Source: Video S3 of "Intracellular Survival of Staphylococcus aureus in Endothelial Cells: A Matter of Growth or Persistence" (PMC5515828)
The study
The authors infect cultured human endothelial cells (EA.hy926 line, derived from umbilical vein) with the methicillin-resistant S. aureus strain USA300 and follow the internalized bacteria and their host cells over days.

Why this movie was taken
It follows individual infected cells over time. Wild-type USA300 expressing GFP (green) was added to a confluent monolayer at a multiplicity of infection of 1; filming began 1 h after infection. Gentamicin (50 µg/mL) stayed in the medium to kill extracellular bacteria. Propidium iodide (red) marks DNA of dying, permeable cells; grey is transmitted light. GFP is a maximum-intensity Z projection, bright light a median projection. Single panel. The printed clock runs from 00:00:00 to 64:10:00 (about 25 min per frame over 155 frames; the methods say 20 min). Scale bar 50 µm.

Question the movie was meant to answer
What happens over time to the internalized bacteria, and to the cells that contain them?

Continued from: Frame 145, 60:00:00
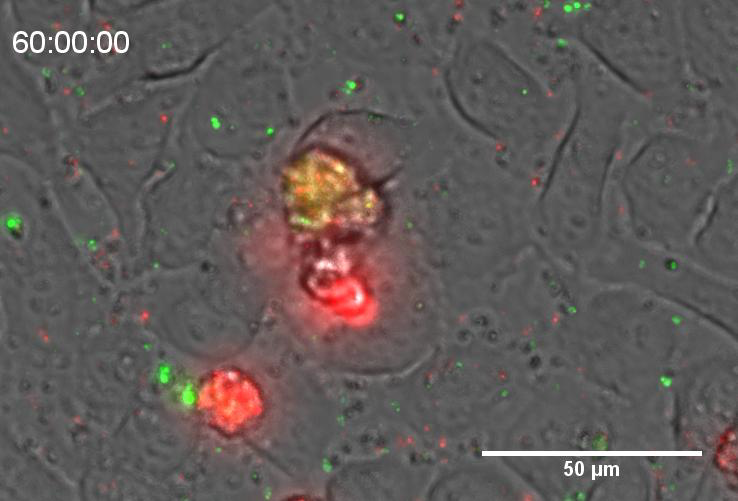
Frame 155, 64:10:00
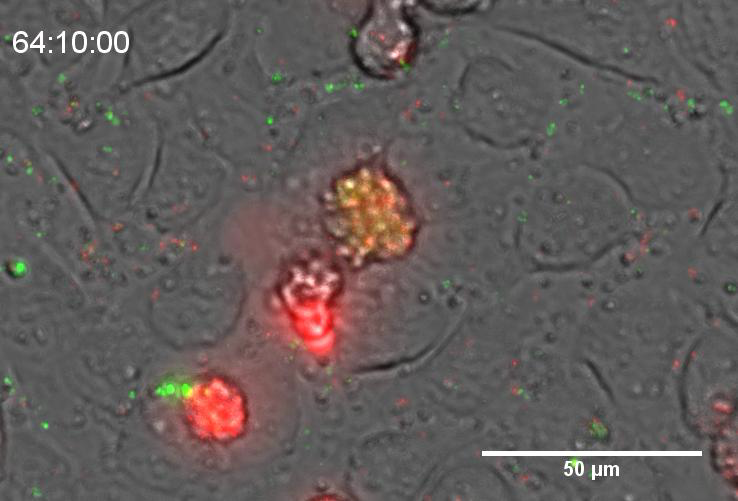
The old remains are now coming apart. The second bacterial mass and the dead carrier beside it stay joined through 63:20. By 64:10 they have moved in opposite directions, about 12 and 9 µm from their 60:00 positions, and touch at most by a thin neck. Living flat cells beneath probably migrate apart and pull them, but simple loss of adhesion would also allow this. The mass becomes more compact without expanding, and propidium iodide stays mixed with its GFP, consistent with many dead bacteria.

The carrier's stained DNA folds into a tapered stack, probably collapsing chromatin. The dye haze stays put as the mass leaves, so released DNA now looks less likely than an out-of-focus dead cell or a faintly stained nucleus.

A rounded, granular cell enters from above by 62:55 and shows a small dye patch by 64:10, without GFP outgrowth; it may be dying. The foci beside the first packed body line up without expanding. At 64 hours, most visible neighbours remain flat and exclude dye, many with persistent GFP specks, though GFP cannot prove viability.

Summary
Endothelial cells engulf *S. aureus*; gentamicin should kill bacteria outside, so each host cell becomes a separate contest. The contests ended differently. The densest initial GFP cluster dispersed by 02:30, whereas a faint clump became a dense mass between 03:20 and 04:35, filled its rounding, blebbing host by 05:50, and was followed by propidium iodide entry at 06:40. A packed neighbour took up dye from 07:30. Another, probably tracked clump stayed small until about 13:45, then filled its host by 17:05. Growth therefore preceded visible host failure, probably through crowding and toxins. After about 18:00 this second mass stopped expanding, and by 30:00 it was dimming. The first packed cell, still bright at 13:20, was mixed with propidium iodide by 30:00 and almost wholly positive by 46:15, probably as its bacteria died. Meanwhile a living endothelial cell carried an old dye-positive corpse, stuck to the second mass, spread beneath it at 32:55, and itself turned ragged from 49:10 and leaky by 57:30. Flat cells carried small GFP foci to 64:10 without outgrowth, and the remains were moved about and finally separated.

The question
Internalized bacteria either multiply explosively, early or after hours of quiet, or remain as small foci without visible outgrowth; some probably die. Outgrowth is followed by host rounding, sometimes blebbing, and propidium iodide uptake, and the bacteria then stop expanding and lose GFP. Many cells with small foci stay flat and exclude dye.

The movie answers this partly. The two outgrowths followed from small clumps (03:20–06:40 and 13:45–17:55) show replication before host collapse. The first can then be traced from replication to dye-filled remains within one host; 22:55–64:10 shows small foci persisting beside such decline. Few hosts were followed, cells enter and leave the crop, and neither GFP viability nor bacterial compartment was tested.

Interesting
First, outgrowths began about ten hours apart, and initial load did not predict them. Some bacteria may lie dormant until they escape their vacuole, as cytotoxic strains do in epithelial cells (PMC8443034), or begin dividing inside it, as USA300-lineage strains do in umbilical-vein endothelium (PMC7714425). The delay is fairly secure, the mechanism a guess; a cytosolic-escape reporter and a growth-dilution dye, tracked per cell, would test it.

Second, small GFP specks rise from about 20 in the field during the first hours to about 100 after 50 h. Slow replication, clump dispersal or uptake of bacteria released from dead hosts could explain this, as could cell movement or changed focus. The rise is clear, its cause unknown; counting specks across the whole recording, with lysostaphin added to kill released bacteria, would help.

Third, one endothelial cell appears to engulf a corpse, repeatedly rounds and re-spreads for over a day, then dies without bacterial outgrowth. Endothelial cells are known to clear dead cells (PMC5712531); here toxins, engulfed debris or chance could have killed it. The carrying and later dye uptake are fairly secure, engulfment and cause are not. Membrane-labelled neighbours, engulfment inhibitors and toxin-deficient mutants could separate these.

